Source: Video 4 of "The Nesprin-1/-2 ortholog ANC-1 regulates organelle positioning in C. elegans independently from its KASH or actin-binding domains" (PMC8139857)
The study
The authors ask how nuclei and other organelles are positioned in hyp7, the large syncytium (many nuclei sharing one cytoplasm) that makes up most of the worm's hypodermis. They compare wild type worms with mutants in anc-1 and in its nuclear envelope partner unc-84, using fluorescent organelle markers in live animals.

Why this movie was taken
It is the wild type example for the lipid droplet marker, to be set beside a matching movie of an anc-1 null mutant. It shows hyp7 in a living young adult expressing MDT-28::mCherry (red), which marks lipid droplets. There is one panel and no other marker. The caption gives one image every 0.2 s for 10 s; the printed clock runs from 0 to 9.407 s. Scale bar 10 µm. The microscope and how the worm was held are not stated specifically for this movie.

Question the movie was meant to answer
How are lipid droplets distributed in wild type hyp7, and how, if at all, do their positions change relative to one another over about 10 s?

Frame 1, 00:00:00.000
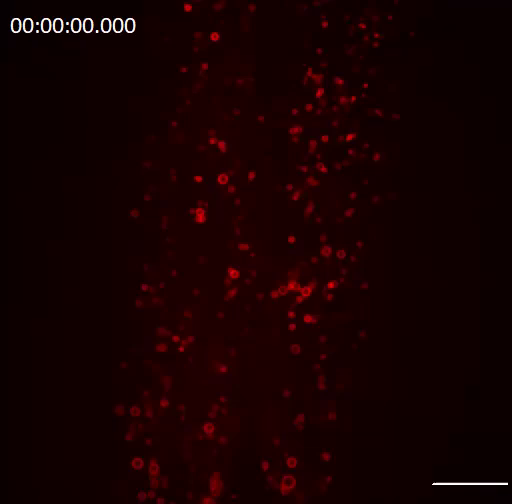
Hyp7 is storing neutral fat in many separate lipid droplets, spread along the length of the syncytium rather than gathered in one mass. Each droplet is a core of triglycerides and sterol esters enclosed by a phospholipid monolayer. MDT-28, the worm perilipin, sits on that monolayer, so the larger droplets, mostly 0.7 to 1.0 µm across at the coat with one near 1.4 µm, appear as rings with darker cores, while smaller ones look like solid dots because their shells are not resolved. MDT-28 is also expressed in muscle and intestine (PMC6797801), so some blurred droplets may lie beneath hyp7.

The droplets form two broad lengthwise bands with a sparse strip between them. One band, which I call the denser, is more crowded over half of the field (about 65 droplets against 43), but the relation reverses toward the other end. The strip is probably the seam, a separate epithelial syncytium running along the worm's side, or a place where hyp7 is thin or out of focus. Some droplets touch in small clusters, while most stand apart.

Hyp7 has no internal cell boundaries to hold its contents in place, and it is bent and squeezed as the body moves. ANC-1 is a giant KASH protein classically known for anchoring nuclei through UNC-84; whether it also helps hold droplets is the question here. This wild type worm supplies the baseline. One frame shows distribution only, so the test is whether neighbouring droplets keep their spacing, as opposed to all shifting together with the body.

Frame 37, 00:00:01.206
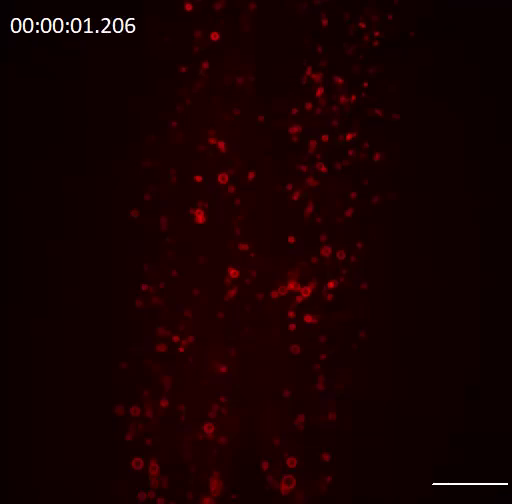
Hyp7 keeps its lipid droplets in place over this first 1.2 s. The touching clusters stay together, the isolated large droplets keep the same neighbours, and the pairs I can follow hold their spacing. Any displacement is at most about 0.2 µm, close to what can be resolved here. No droplet makes a directed run, as motor-driven transport along microtubules would produce, and none visibly fuses or splits.

This fits droplets held by a cytoplasmic scaffold, but does not yet show one. Crowded, viscous cytoplasm alone could keep micrometre-sized droplets nearly still for a second, because they diffuse slowly. The worm's body also barely moved, so hyp7 has hardly been loaded by bending or squeezing. A stronger test would be whether the droplets keep their arrangement while the body deforms, and whether they lose it without ANC-1.

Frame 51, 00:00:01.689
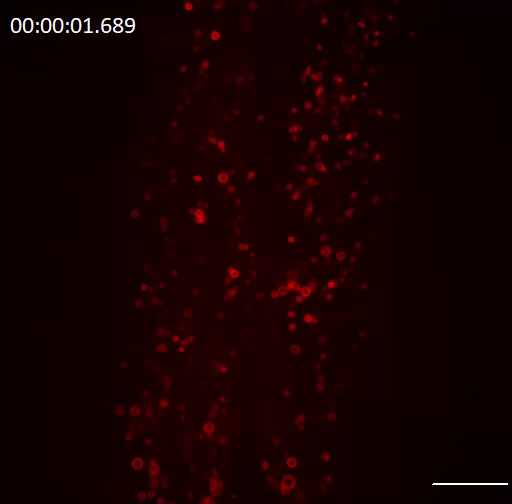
Hyp7 again holds its lipid droplets in place, with no clear rearrangement over this half second. The touching clusters stay intact, the large ringed droplets keep their neighbours, and remaining offsets are about 0.1 to 0.2 µm, too small to separate from slight body movement or measurement error.

The small droplets add something, because they should wander most. In a water-like fluid, a droplet 0.5 to 1 µm across would typically diffuse more than half a micrometre in this time, yet the small ones I can follow hold station beside the large ones. Their surroundings therefore restrain them well beyond what water would, through crowding, a cytoskeletal or membrane network, tethering, or some mix. A motor-driven run at a typical 1 µm/s would also cover about half a micrometre, and I see none. Hyp7 is still barely deformed, so this does not test ANC-1's role under load.

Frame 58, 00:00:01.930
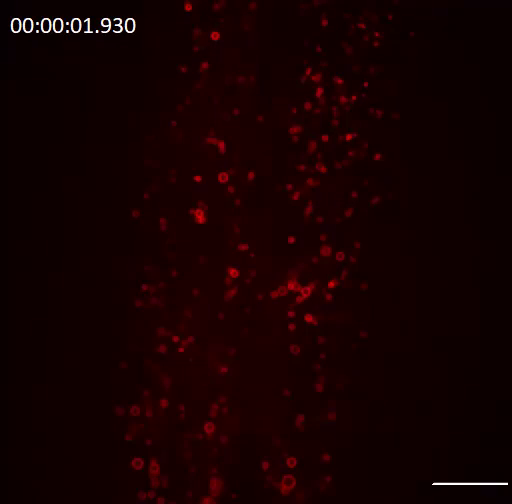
Hyp7 still holds its lipid droplets in the same arrangement. The touching clusters stay joined, the isolated large droplets keep their neighbours, and the typical shift is under 0.1 µm with no shared direction, so neither flow of the cytoplasm nor a body movement is evident. The compressed recording refreshes its whole picture at this moment after carrying much of it over since the start, so these small shifts have probably built up over nearly 2 s rather than 0.24 s.

One large droplet in the denser band loses its clear dark core, while the ring of the droplet beside it stays distinct. The MDT-28 coat is unlikely to have been remodelled in a quarter of a second, and the picture refresh is the likeliest cause, although this single plane cannot exclude slight vertical motion.

Since almost nothing has moved more than about 0.3 µm in nearly 2 s, the refresh strengthens the baseline of stable spacing. With hyp7 barely deformed, it cannot separate ANC-1-dependent anchoring from restraint by crowded cytoplasm.

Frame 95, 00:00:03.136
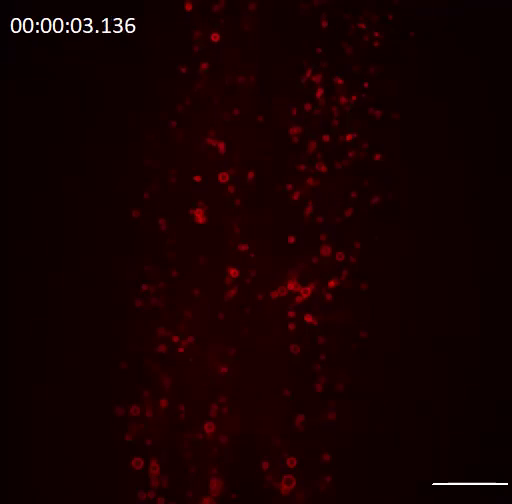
Hyp7 keeps its lipid droplets in their places over another 1.2 s: touching clusters stay joined, and both large and small droplets keep the same neighbours. The shifts I can follow are at most about 0.15 µm, with no run, fusion or flow.

These values cannot show whether the droplets jiggle within a fixed confinement, because compression carries much of the previous picture forward and can hide very small movements. What the interval does bound is larger motion: for droplets 0.5 to 1 µm across, water-like surroundings would typically allow more than 1 µm in this time, so the restraint is strong, whether from crowding, a network or tethers.

In the denser band, an elongated signal now begins to resolve as two small droplets with centres about 1.2 µm apart. The large droplet that lost its dark core still lacks a clear one, but the carried-over picture makes this weak evidence of a lasting change in depth. Hyp7 is still barely deformed, so ANC-1's contribution remains untested.

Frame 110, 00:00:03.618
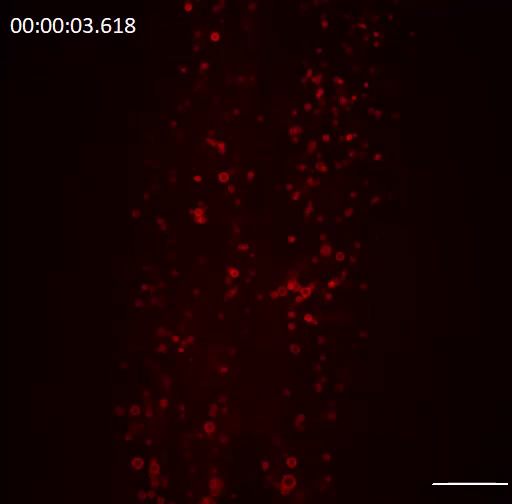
Hyp7 still holds its lipid droplets in the same arrangement after another 0.48 s. Most droplets I can follow shift by no more than about 0.1 µm. The exception is a faint touching pair at the outer edge of the sparser band: one droplet slides about 0.25 µm outward while its partner stays. The same droplet has crept outward since the start, by roughly 0.7 µm in all, so this is probably slow local motion, although its early position is blurred.

The touching clusters show that the droplets also keep their identities. In the large cluster of the denser band, MDT-28 still outlines separate rings beside one another. Once the monolayers of two droplets this size join, coalescence would normally finish well within a second, so these contacts are stable, with phospholipids and coat proteins probably keeping the fat cores apart. Whether the droplets adhere or are simply penned together by their surroundings is not visible.

With hyp7 still barely deformed, this extends the wild type baseline without showing what holds the droplets or whether ANC-1 contributes.

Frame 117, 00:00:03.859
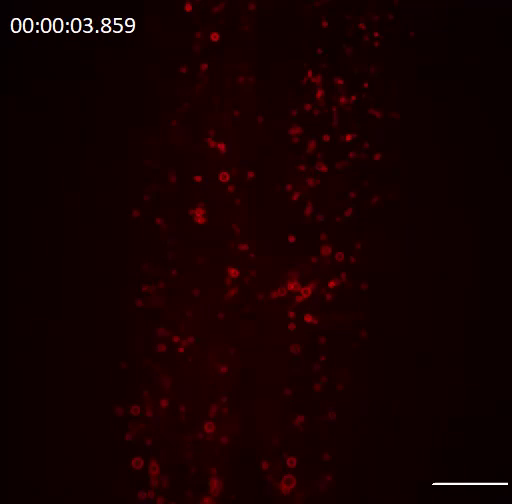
Hyp7 keeps its lipid droplets in the same overall arrangement over another 0.24 s. The large ringed droplets and most small ones stay within about 0.15 µm of their positions and keep their neighbours, with no shared drift or flow.

One small pair in the denser band does come apart. Its two droplets, earlier a single elongated signal, are now distinct round spots about 1.4 µm apart, against 1.2 µm in the previous image I compared. At the outer edge of the sparser band, the creeping droplet moves another 0.2 µm from its start. The recording refreshes its whole picture here, so part of both steps may have accumulated earlier. The same refresh probably explains why the compact cluster in the sparser band looks better separated and why two faint small droplets in the denser band blur into a line; surface tension would quickly round a fused droplet, so the line is not convincing fusion.

Hyp7 is still barely deformed, so crowded cytoplasm and ANC-1-dependent anchoring remain equally possible explanations for the general stability.

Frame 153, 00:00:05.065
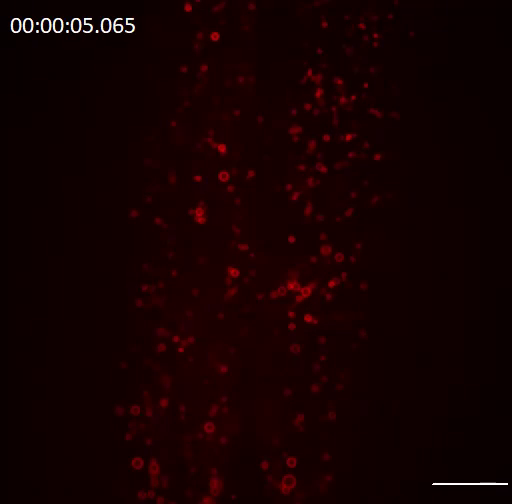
Hyp7 keeps its overall lipid droplet arrangement over another 1.2 s, but the small pair in the denser band separates further. Its larger member moves about 0.35 µm away from a nearly stationary partner, taking the gap between centres from about 1.4 to 1.7 µm. At the outer edge of the sparser band, one faint droplet moves about 0.4 µm inward and another about 0.2 µm outward, while the large ringed droplets stay within about 0.1 µm. Body movement or cytoplasmic flow would carry neighbours together, so local jostling, a brief tug or thermal motion within a small confined space is more likely.

In a short chain of droplets in the sparser band, the brightest shifts about 0.2 µm and stands out more from its neighbours, which remain beside it. Nothing visibly fuses or makes a sustained run. The restraint therefore leaves small droplets some play and lets loose contacts open without letting droplets travel far. With hyp7 still barely deformed, ANC-1's part in it remains untested.

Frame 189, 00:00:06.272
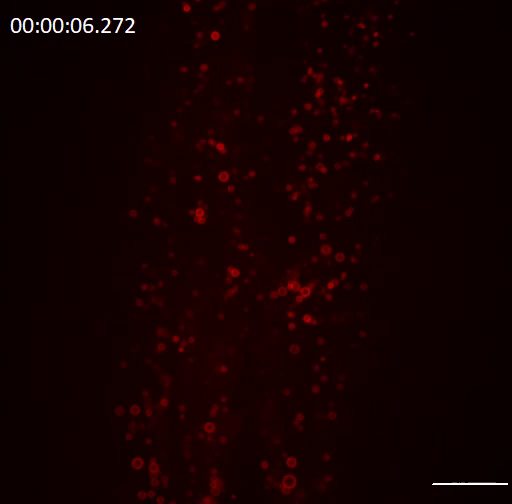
Hyp7 keeps its lipid droplets in the same overall arrangement over another 1.2 s, with slight local play. In the short chain in the sparser band, the brightest droplet eases back about 0.25 µm, and a faint droplet gains signal at the far end, so the chain now looks longer and curved. That droplet has probably risen into focus or resolved from the blur, since no droplet is seen travelling there. The large ringed droplet a few micrometres away stays within about 0.1 µm. A body movement or broad cytoplasmic flow should have carried both, so the motion is probably local: thermal jostling, droplets nudging one another, or a small tug from a motor or membrane.

The separated pair in the denser band stays apart at about 1.8 µm. Several small droplets now look crisper, and some show cores, without clear changes in place or size, so focus or compression is likelier than remodelling of the MDT-28 coat. The touching clusters remain intact. Restraint in hyp7 thus appears compliant rather than rigid, but with little body deformation, ANC-1's part remains untested.

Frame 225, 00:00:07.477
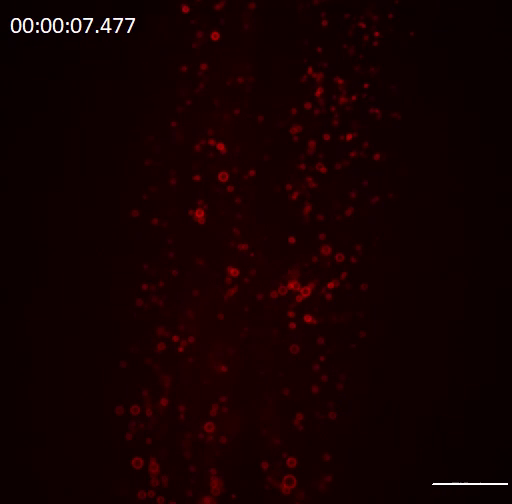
Hyp7 continues to hold its lipid droplets in the same overall arrangement over another 1.2 s, and the local shift seen earlier does not develop into transport. The brightest droplet of the short chain in the sparser band now stays within about 0.1 µm, so its earlier movement ended quickly, as expected for a confined wobble or a brief nudge rather than a sustained motor-driven run.

The remaining play is again in small, faint droplets at the sparser band's outer edge. One moves almost 0.5 µm outward, reversing its earlier inward step. The creeping droplet goes another 0.2 µm outward, toward a neighbour that moves 0.2 µm toward it, while the nearby large ringed droplet stays put. The far end of the chain also appears to shift, but it is still gaining signal, so its position is uncertain. Such uncoordinated motion argues against flow or body movement. The touching clusters remain intact.

Hyp7 thus seems to restrain small droplets loosely and large ones more closely, a difference that size alone could produce, so ANC-1's part remains untested.

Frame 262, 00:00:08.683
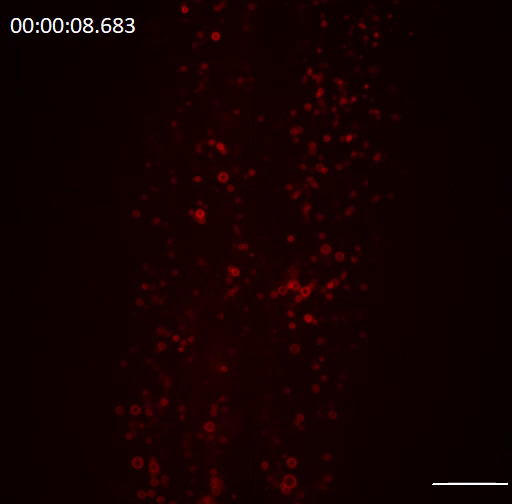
Hyp7 keeps its lipid droplets in the same arrangement over another 1.2 s, with a very slight shared strain at its end. In the denser band, droplets toward one end shift about 0.11 µm together, while a group roughly 15 µm along the band shifts about 0.05 µm the opposite way; much of this appears in the last image. Groups converging like this would fit a lengthwise shortening of the tissue by about 1%, perhaps from underlying muscle, although it is close to the measurement limit and the sparser band barely moves.

If real, the droplets follow this small deformation with their neighbours rather than slipping past one another, as expected in an elastic or very viscous cytoplasm. At the outer edge of the sparser band, the droplet that had been creeping outward now turns back by about 0.2 µm, which suggests that its drift was not a committed run. The touching clusters persist. So small a strain hardly challenges ANC-1.

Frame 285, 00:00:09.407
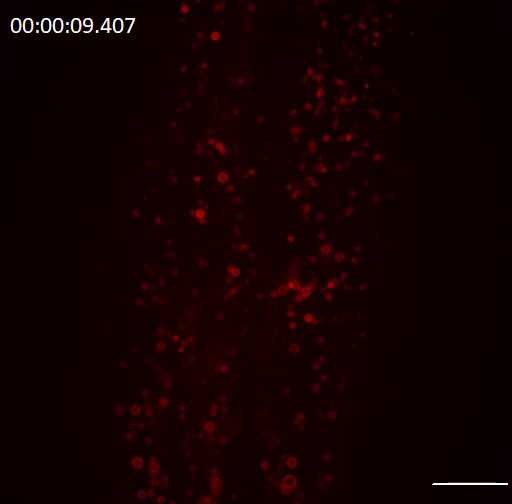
Hyp7 ends the recording with its lipid droplets still in the same arrangement. The slight convergence in the denser band grows first: droplets toward one end reach about 0.2 µm from their place at 7.477 s, then fall back to about 0.1 µm by the last image. Such a brief, reversible shift would fit a small muscle twitch that the droplets follow together, though it remains near the measurement limit. Elsewhere most droplets stay within about 0.1 µm, the touching clusters stay joined, and the droplet at the outer edge of the sparser band moves back another 0.15 µm.

Across 9.4 s, wild type hyp7 therefore keeps droplets dispersed with largely stable neighbours: the typical net shift is about 0.14 µm, while a few small droplets moved up to about 1.3 µm, slowly or reversibly. I saw no sustained run, fusion or bulk flow. Water-like cytoplasm would let small droplets wander several micrometres in that time, so most are strongly confined.

Crowding, a cytoskeletal or membrane network, and ANC-1-dependent anchoring could each contribute. Because this body barely deformed, the anc-1 null comparison is most informative if body movement is similar; droplets sliding past their neighbours there would implicate ANC-1.

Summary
Wild type hyp7 stores fat in many MDT-28-coated lipid droplets spread along two lengthwise bands, and holds most of them in one arrangement throughout 0 to 9.407 s. The larger droplets resolve as rings, mostly 0.7 to 1.0 µm across at the coat, and the long-lived clusters stay together. The typical net shift over the movie is about 0.14 µm, and nine in ten droplets move less than 0.4 µm. Water-like cytoplasm would let small droplets wander micrometres, so they are strongly restrained.

The restraint is compliant. At the outer edge of the sparser band, one small droplet creeps about 1.3 µm outward by 7.7 s, then returns about 0.4 µm. In the denser band, two small droplets part from about 1.0 to 1.9 µm between centres, and a ringed droplet creeps about 0.5 µm past a large neighbour, mostly before 3.859 s. Near the end, droplets at one end of the denser band shift together by about 0.2 µm and partly return, perhaps with a slight muscle twitch. I saw no bulk flow, sustained run or convincing fusion. Crowding, a cytoskeletal or membrane network and ANC-1 could all contribute.

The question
In wild type hyp7, lipid droplets are dispersed as singles and small clusters. One band is denser over half of the field, and the other holds more toward the opposite end. Their relative positions are largely stable over about 10 s. The 0 and 9.407 s frames show this best, because nearly the whole pattern can be matched between them. The 1.930, 3.859 and 7.477 s frames reveal the few local exceptions, up to about 1.3 µm.

The movie answers the wild type question clearly for the larger droplets, and partly for faint ones, whose identity and depth are uncertain. Compression hides very small movements in the first 4 s, so the jiggling of single droplets cannot be read there. The movie does not show that ANC-1 causes the stability. In the paired anc-1 null movie, a large droplet aggregate sweeps about 20 µm in roughly 2.6 s past slower neighbours, which contrasts strongly with this worm. A group of droplets elsewhere in that field also drifts about 5 µm, so body movement may not be matched, and more animals are needed.

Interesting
1. Some small droplets may separate from close partners. In the denser band, an elongated signal at 0 s resolves as two droplets about 1.4 µm apart by 3.859 s and 1.9 µm by 7.477 s, and they remain about 1.7 µm apart at the end. This could be a loosened contact, a small tug or, in part, a focus change. Confidence is moderate that they part and low about the cause. Fast z-stacks with microtubule or ER markers, and microtubule depolymerization, would test it; MDT-28 binds a dynein light chain (PMC6797801), so a motor is plausible.

2. Touching droplets persist without visible coalescence. The large cluster in the denser band keeps distinct rings throughout. Their coats may block fusion while something holds them together. I am confident of the persistence, but not of true contact. Electron microscopy, and longer imaging with and without MDT-28 using another droplet dye, would test this.

3. Droplet size may vary along hyp7. One end of the denser band holds many small droplets, while large rings are more common toward the other end in both bands. This could reflect local lipid supply or droplet growth, or merely the focal plane. Confidence is low. Whole-body z-stacks of many fed and fasted worms would test it.

